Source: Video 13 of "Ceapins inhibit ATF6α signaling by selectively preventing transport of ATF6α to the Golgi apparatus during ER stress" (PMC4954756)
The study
ATF6α is a membrane-bound transcription factor of the endoplasmic reticulum (ER) that is activated during ER stress. The authors use Ceapins, small molecules that inhibit ATF6α signalling, to study how ATF6α is controlled in human cells.

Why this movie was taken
It is the compound-plus-cycloheximide arm of a washout experiment; companion movies show vehicle controls. Human U2-OS cells stably express GFP-ATF6α (greyscale, single channel), which is in the ER in untreated cells. They were pretreated for 3 h with cycloheximide (0.1 µg/ml) to block protein synthesis, and it was kept in all solutions. Ceapin-A1 (10 µM) was added just after 0 min; about 16 min later cells were washed once with PBS and given medium without Ceapin. No ER stressor is described for this experiment. Spinning disk confocal, 20x objective, one frame per minute; the printed clock runs from -3 to 31 min. No scale bar is visible in the frames supplied.

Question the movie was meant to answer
Does the distribution of GFP-ATF6α change when the compound is added and then removed while protein synthesis is blocked, and if so, when and how?

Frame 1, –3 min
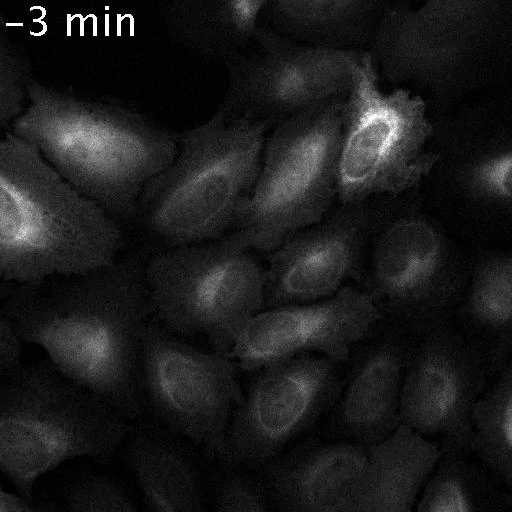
ATF6α sits in the ER membrane as a stress sensor, with a lumenal domain that responds to misfolded protein and a cytosolic transcription factor domain. From other work, stress releases it into COPII vesicles bound for the Golgi, where the proteases S1P and S2P cut it and free the N-terminal fragment to enter the nucleus and switch on chaperone genes. Ceapin-A1 blocks this signalling, and the experiment asks whether adding and then removing it redistributes ATF6α. Because cycloheximide has blocked synthesis for 3 h, any change should come mainly from molecules that already exist, and any recovery could not rely on newly made protein.

Before the compound, GFP-ATF6α is spread through the ER network: it outlines the nuclear envelope, which is continuous with the ER, is densest in the perinuclear ER, and thins toward the cell edge, most clearly in the brightest cell. I see no distinct clusters of puncta. Expression varies widely between cells, yet signal persists, so a substantial pool has outlasted the synthesis block. The faint nuclear signal could be ER above or below the nucleus or some cleaved fragment; this frame cannot separate them. Cells with a smoother glow are probably cut at a different focal height.

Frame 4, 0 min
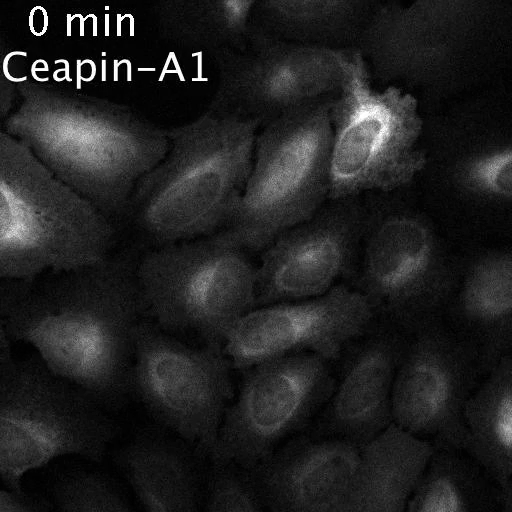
GFP-ATF6α keeps its resting ER distribution through these three minutes: it still lines the nuclear envelope, is densest in the perinuclear ER and thins toward the periphery, with no distinct clusters or clear gain in nuclear signal. The compound goes in just after 0 min, so despite the label this is best read as the last baseline frame, and it says nothing yet about Ceapin's effect.

The steady pattern suggests that ongoing synthesis is not needed to hold ATF6α in the ER over this period, and that the synthesis block and imaging do not by themselves make it cluster within these minutes. Individual molecules may still be diffusing in the membrane, which a constant overall pattern would hide. Nuclear rims look sharper in some cells, probably from a small focus change, and all cells shift together, so this is not migration.

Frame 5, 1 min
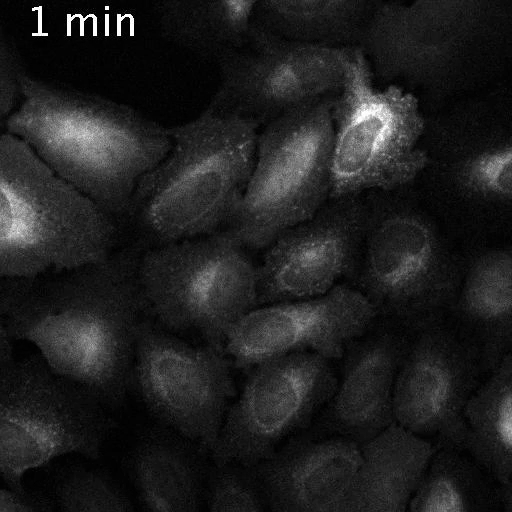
GFP-ATF6α has begun gathering into small foci within about a minute of Ceapin-A1 addition. Fine puncta now dot the outer cytoplasm of the brightest cell, the elongated cell beside it and several others, where the signal was smooth at 0 min. Focus alone is an unlikely cause, since several of these cells already had sharp nuclear rims. Cells with a smooth glow show few or no puncta, perhaps because they sit at another focal height.

With synthesis blocked, these foci must come mainly from existing ATF6α. Probably molecules diffusing in the ER membrane are being captured at discrete sites, which would be fast enough. Later work found that Ceapins tether ATF6α to the peroxisomal protein ABCD3; this single channel cannot identify the sites or exclude ER exit sites. Most ATF6α still marks the nuclear envelope and perinuclear ER, so capture is only partial, and nuclear signal shows no clear rise that would suggest cleavage.

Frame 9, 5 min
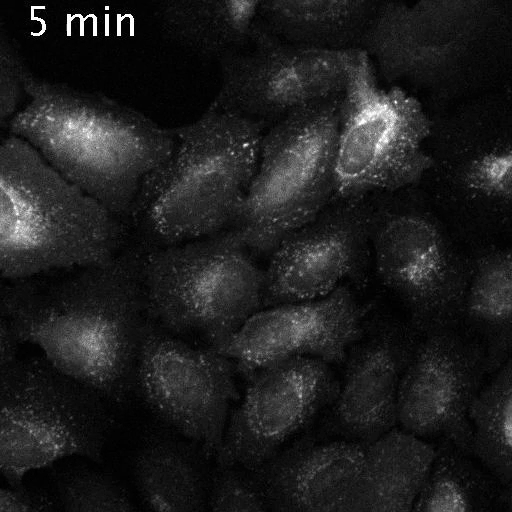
GFP-ATF6α keeps draining from the diffuse ER pool into foci, and the response now reaches most cells. Foci brighten and multiply steadily from minute to minute, and some persist near the same spots, such as the cluster at the edge of the elongated cell, which suggests fixed or slow-moving sites filling with ATF6α. Cells that glowed smoothly at 1 min now show puncta too, so their apparent lack of response was only temporary, from slower or less visible accumulation.

The nuclear rim fades in the elongated cell and in the rounded cell below the brightest one, as expected if ATF6α diffuses away through the continuous ER membrane, though a small focus change may add to this by 5 min. The brightest cell keeps a strong rim and perinuclear ER, perhaps because its ATF6α outnumbers the capture sites. Foci crowd beside some nuclei, where Golgi cannot be excluded, but many remain scattered peripherally, unlike wholesale Golgi delivery. Nuclear signal shows no clear rise.

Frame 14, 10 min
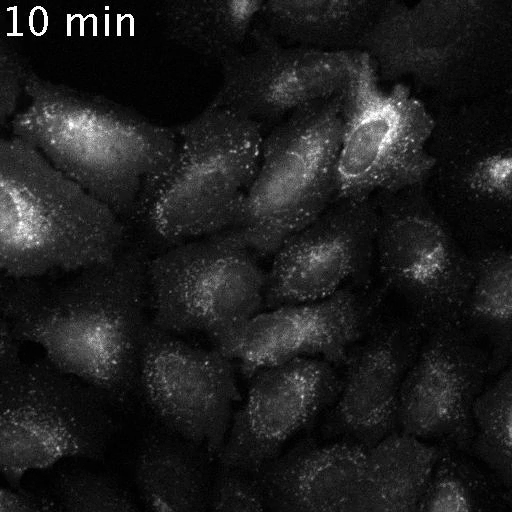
GFP-ATF6α capture has slowed and is nearing a plateau: the foci formed in the first five minutes persist while Ceapin remains, and change only modestly. They look somewhat coarser and easier to pick out in the upper-left cell and the periphery of the brightest cell, so some ATF6α may still be joining existing sites. The diffuse signal between foci has fallen only by about a tenth to a fifth in several cell bodies, so much ATF6α remains uncaptured. The brightest cell in particular keeps a strong nuclear rim and perinuclear ER. Filled sites could explain this in a strong overexpressor, but later work reports ABCD3 about ten-fold more abundant than ATF6 and probably not saturated (PMC6588346). A binding equilibrium, or ER out of reach of a site, is equally possible.

Foci stay scattered to the cell edge, and the elongated cell keeps its edge cluster with only small shifts. This lasting peripheral pattern argues further against bulk transport to the Golgi, although the juxtanuclear group in the rounded cell remains ambiguous. Nuclear signal does not rise; in the brightest cell it is about a tenth lower than at 0 min, as expected if part of it is ER above and below the nucleus. A nuclear outline emerges beside the brightest cell, probably through refocusing, so rim strength alone is a weak measure of ER depletion.

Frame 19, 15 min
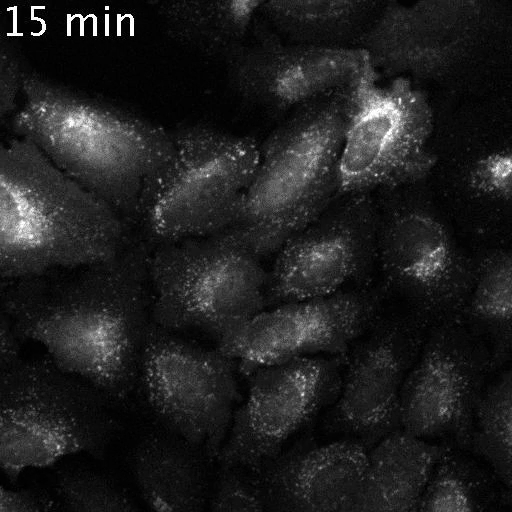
GFP-ATF6α is holding near a steady state in its captured form. The foci stay distinct and scattered through most cells from 10 to 15 min, with no sustained loss and only a slight gain. The capture sites probably hold ATF6α for as long as Ceapin is present, though individual molecules could still exchange unseen. The brightest cell keeps both its peripheral foci and a strong perinuclear ER and nuclear envelope pool, so the plateau leaves some ATF6α uncaptured. Nuclear signal still shows no convincing rise.

The cell carrying the edge cluster abruptly draws in its margin beside the cell-free gap between 13 and 14 min, and the faint lamella of the cell above it also recedes. Foci there shift and crowd together with the shrinking cytoplasm, and its perinuclear signal steps up by about a sixth in the same minute. The contraction itself therefore concentrates ATF6α around the nucleus, and this local crowding need not mean further capture. The cause is unclear, and only a few cells do it.

With the washout due at about 16 min and no rinse marked yet, this frame belongs to the plateau against which reversal can be tested.

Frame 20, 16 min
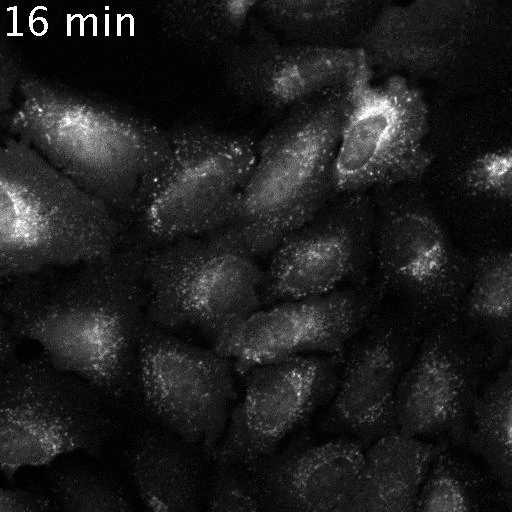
GFP-ATF6α stays captured at the time the washout is due. The foci persist across the cells, including the edge cluster of the elongated cell and the scattered peripheral foci of the brightest cell, which also keeps its uncaptured nuclear envelope and perinuclear ER pool. Some foci look slightly crisper, but this is no more than focus would explain, and nuclear signal shows no convincing rise. All cells shift together, consistent with the dish being handled rather than with migration.

Ceapin addition was marked on the movie when it happened, but no rinse is marked here and the signal between cells is unchanged, so this frame is best read as the plateau continuing with Ceapin still present. It says nothing about reversibility.

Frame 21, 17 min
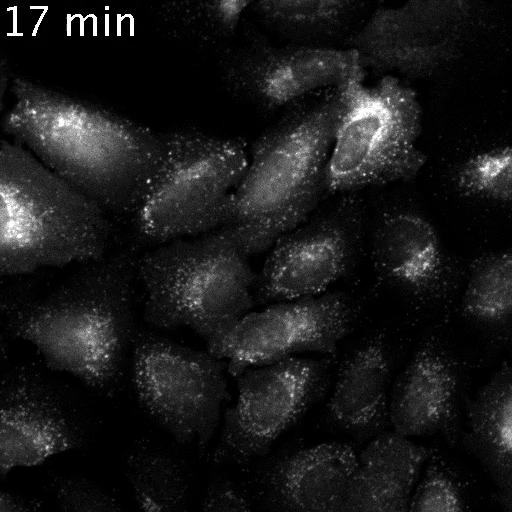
GFP-ATF6α remains captured as handling for the washout begins. The foci persist in the same arrangement, including the edge cluster of the elongated cell, the scattered peripheral foci of the brightest cell and the juxtanuclear group in the rounded cell. No cell shows a clear return of signal to the diffuse ER, and nuclear signal shows no convincing rise.

The gaps between cells turn darker while the cells themselves keep their signal, and the vehicle arm (Video 12) darkens in the same way at the same clock time. Probably the compound-containing medium is being drawn off, leaving less fluorescence from the fluid above the cells. No rinse is marked yet, so Ceapin is probably still inside the cells, and the persistence of foci is no measure of how fast they release ATF6α. The lower background and sharper margins also make foci look crisper, so this is not evidence of further capture.

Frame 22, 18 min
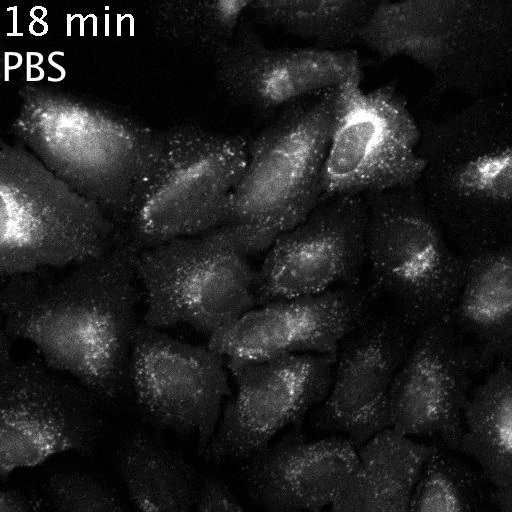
GFP-ATF6α is still captured as the cells go through the PBS rinse, which is marked on this frame. Foci persist in the edge cluster of the elongated cell, in its outer cytoplasm and around the brightest cell, and in most cells stand out about as strongly as at 17 min. They look softer only in a few places, such as the lamella of the large left-hand cell, so release is not yet established.

Perinuclear ER looks smoother and brighter, most clearly in the brightest cell, but the whole field brightens by about a sixth between 16 and 18 min. The vehicle arm (Video 12) brightens by a similar amount at its rinse, so fluid exchange, refocusing or cell thickening can explain this without ATF6α leaving its sites. The brightest cell's nuclear signal rises in the same proportion, so it does not suggest cleaved fragment entering the nucleus.

The upper-left cell draws in its tip, and the brightest cell's upper margin recedes. Cells in the Ceapin arm without cycloheximide (Video 11) also contract at their rinse. Fluid shear, or weakened adhesion if the PBS lacks calcium and magnesium, probably explains this better than ATF6α does.

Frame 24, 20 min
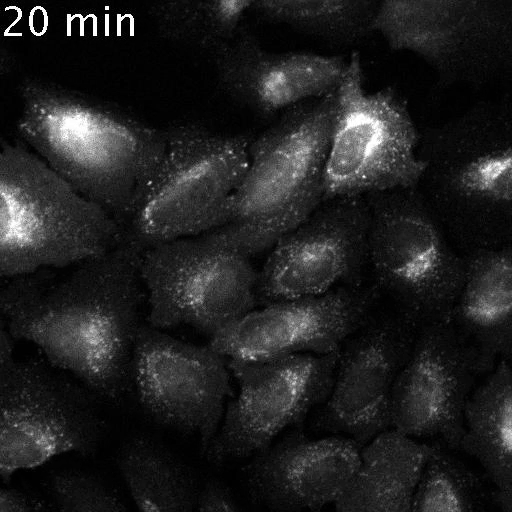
GFP-ATF6α is beginning to leave its capture sites and return to the general ER as Ceapin-free medium replaces the PBS at 19 min. Foci dim progressively through 19 and 20 min in nearly all cells, including the elongated cell's outer cytoplasm, the upper-left cell and the brightest cell's periphery. Meanwhile perinuclear signal becomes smoother and the nuclear outline begins to re-emerge in the elongated cell. Defocus alone fits poorly, because that rim sharpens as foci fade and one compact spot beside the elongated cell stays crisp. Vehicle-treated cells (Video 12) show no comparable change over these minutes.

Probably, as Ceapin leaves the cells, tethers come apart and existing ATF6α diffuses back through the continuous ER membrane; with synthesis blocked, new protein is an unlikely source. Release is only starting: the edge cluster and most foci remain, somewhat dimmer. The brightest cell's nuclear signal edges up while its surrounding ER brightens and the cell contracts, but other nuclei barely change, so nothing here clearly indicates cleavage. The brightest cell's upper margin narrows further to a thin strand, probably a response to the rinse.

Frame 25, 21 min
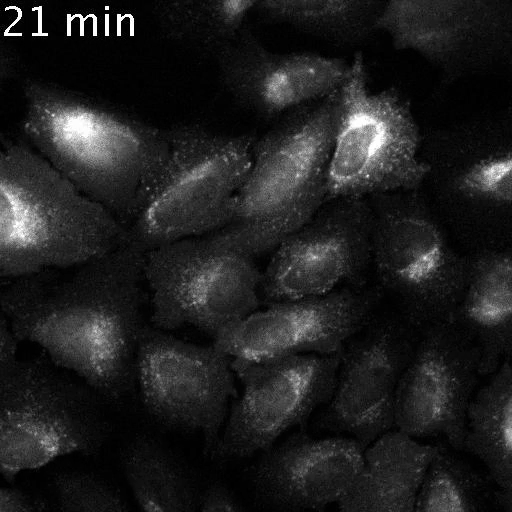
GFP-ATF6α keeps leaving its capture sites and rejoining the continuous ER, about two minutes after Ceapin-free medium went on. Foci have lost nearly half of their plateau contrast and dim further in the elongated cell's outer cytoplasm, including its edge cluster, and in the upper-left cell. The brightest cell's periphery becomes finer and more net-like, and its nuclear envelope reads as a smoother, more continuous line. Rims that sharpen while foci fade are better explained by redistribution within the membrane than by defocus alone, although the compact spot I used as a focus reference at 20 min has now faded too, so that part of the argument is weaker.

Release is graded and incomplete, with many faint foci left, probably as Ceapin washes out of cells and tethers let go over minutes. Because synthesis is blocked, the returning ER signal most likely comes from the captured molecules themselves. The brightest cell's nucleus stays brighter than on the plateau but well below its perinuclear ER, and most other nuclei are steady, so release is not visibly leading to cleavage.

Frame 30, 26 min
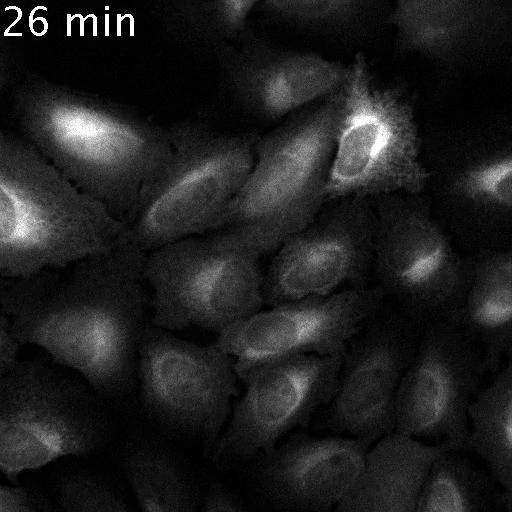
GFP-ATF6α has almost completely left its capture sites and returned to the continuous ER, so the redistribution is reversible. Most foci disappear between 21 and 24 min, including the edge cluster of the elongated cell, and from 24 to 26 min the recovered pattern largely holds. The incomplete release seen at 21 min was therefore a transitional stage, not a stable remnant. The brightest cell's periphery resolves into a fine ER meshwork, and nuclear rims are continuous in many cells. Because these fine structures stay sharp, defocus cannot explain the loss of foci.

Probably Ceapin falls below the level needed to hold the tethers, and freed ATF6α diffuses back through the membrane within minutes. Total signal across the field changes by only a few percent from 19 min while the foci vanish, which favours redistribution over degradation at the foci. Foci clear on much the same schedule in the Ceapin arm without cycloheximide (Video 11), so release does not depend on new synthesis. Granular juxtanuclear signal also smooths out, which suits ER return better than Golgi retention.

The brightest cell's nuclear signal is about a quarter above its plateau level, as is that of one other cell that has compacted, but other nuclei are nearly unchanged. More ER above and below the nucleus in these thicker cells probably explains this. In stressed cells (Video 2) the nucleus keeps filling for over an hour and the rim is lost, whereas here the rim stays distinct, so release does not visibly trigger cleavage.

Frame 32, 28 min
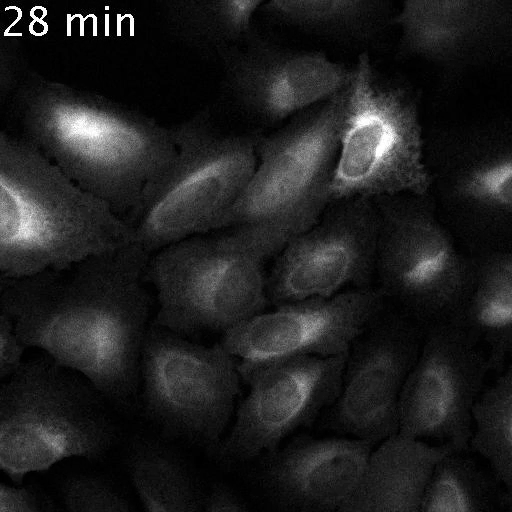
GFP-ATF6α stays in its recovered ER distribution, with no foci re-forming about nine minutes into Ceapin-free medium. It again lines the nuclear envelope, concentrates in the perinuclear ER and thins through the periphery. Perinuclear signal remains denser than before the compound in several cells, including the elongated and rounded ones. In the elongated cell that excess appeared with the margin retraction at 14 min and grew at the rinse, so cell contraction probably accounts for much of it. The stability of the pattern suggests that too little Ceapin remains to rebuild the tethers, and that released ATF6α is retained in the ER rather than passing through on its way to the Golgi. With synthesis blocked, the pool holding this pattern is most likely the same one that was captured earlier.

The brightest cell's nuclear envelope reads as a cleaner line, its peripheral meshwork is a little softer and its nuclear interior is no brighter overall than at 26 min. This is not the progressive filling expected if cleaved fragment were entering the nucleus. The common shift of all cells is not migration.

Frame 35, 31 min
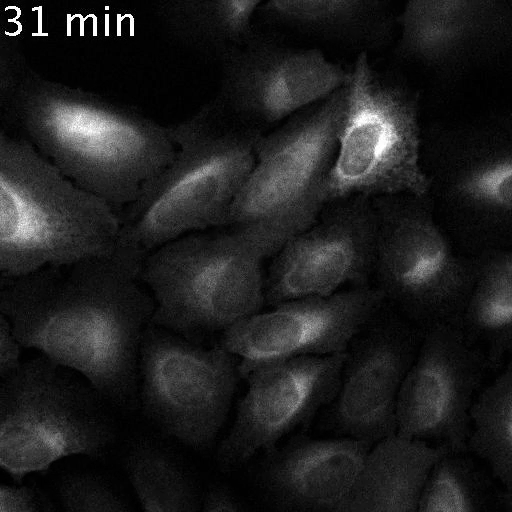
GFP-ATF6α stays in an ER distribution to the end, about twelve minutes into Ceapin-free medium. It still lines the nuclear envelope, is densest in the perinuclear ER and forms a fine peripheral meshwork in the brightest cell. No foci re-form, so the return looks stable. The brightest cell's nuclear signal has eased back close to its level before the compound, which argues against continuing cleavage. The elongated cell has re-extended a faint lamella toward the cell-free gap, so its earlier retraction was temporary, yet its perinuclear signal stays denser than at the start.

Overall, foci appear within about a minute of Ceapin-A1, reach half of their plateau by 2 to 3 min and level off by about 8 to 10 min. After the rinse at 18 min they begin dissolving at 19 to 20 min, are half gone between 21 and 22 min and mostly gone by 24 min. Release therefore starts after a short lag, but once under way is about as fast as capture. The lag probably reflects fluid exchange and compound leaving the cells. Vehicle-treated cells under cycloheximide (Video 12) form no such foci during addition or rinsing, so neither handling nor the synthesis block makes or clears them. If cycloheximide blocked synthesis as intended, which this movie does not measure, both steps mainly move existing ATF6α. Whether the released protein can again respond to stress is untested here.

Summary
ATF6α is an ER membrane stress sensor. From other work, stress sends it to the Golgi, where proteases free a fragment that enters the nucleus. Before compound (–3 to 0 min), GFP-ATF6α lined the nuclear envelope and filled the perinuclear and peripheral ER. Foci appeared within about a minute of Ceapin-A1 addition, reached half of their plateau by 2 to 3 min, levelled off near 8 to 10 min and persisted through the rinse marked at 18 min. Capture was partial: the signal between foci fell only by about a tenth to a fifth in several cell bodies. Probably ATF6α diffusing in the membrane was captured at discrete sites; later work shows Ceapin tethering ATF6α to peroxisomal ABCD3 (PMC6588346), but no marker here identifies the sites. Fresh medium is marked at 19 min. Foci then faded, were half gone between 21 and 22 min and mostly gone by 24 min, while smooth ER and nuclear rims returned and held to 31 min. Total signal changed by only a few percent as the foci vanished. The brightest cell's nuclear haze rose by about a quarter over its plateau level after the rinse and eased back toward baseline by 31 min; one other compacted cell stayed brighter, and most nuclei barely changed. With rims intact, extra ER above and below the nucleus explains this better than cleavage.

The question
Yes: GFP-ATF6α moves from diffuse ER into foci after the compound is added, and returns after washout. Compare –3, 5 and 17 min for capture, then 17, 21 and 31 min for release. The vehicle arm under cycloheximide (Video 12) forms no such foci during addition or rinsing, so the changes follow Ceapin, not handling or the synthesis block. Foci form and clear on a similar schedule without cycloheximide (Videos 8 and 11). This movie answers "how" only partly. Steady total signal under cycloheximide favours reuse of existing ATF6α, but the synthesis block is not measured and molecules are not tracked. The identity of the foci and the released protein's ability to respond to stress remain untested here.

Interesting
1. Capture leaves much ATF6α behind. The brightest cell keeps a strong nuclear envelope and perinuclear pool at 17 min despite many foci. Saturated sites are one explanation, but later work reports ABCD3 about ten-fold more abundant than ATF6 and probably not saturated (PMC6588346); overexpression here could differ, and a binding equilibrium would look the same. Low to moderate confidence in saturation. Test: plot captured fraction against expression, and vary ABCD3 level and Ceapin dose.

2. Recovery is not exact. At 31 min, several cells, including the elongated and rounded ones, have denser perinuclear signal than at –3 min. In the elongated cell the excess began with a margin retraction at 14 min, before the rinse, and grew at the rinse, so contraction is a likelier cause than Golgi retention. Moderate confidence. Test: z-stacks with ER and Golgi markers.

3. Release is about as fast as capture once it starts. Foci take 2 to 3 min to reach half of their plateau and 3 to 4 min after the rinse to lose half, including an initial lag of a minute or two. Tether turnover therefore probably takes minutes or less, and the lag may be fluid exchange and compound exit. The timing is fairly certain, its cause is not. Test: faster perfusion, a dose series, and photobleaching of foci with Ceapin present to measure exchange.

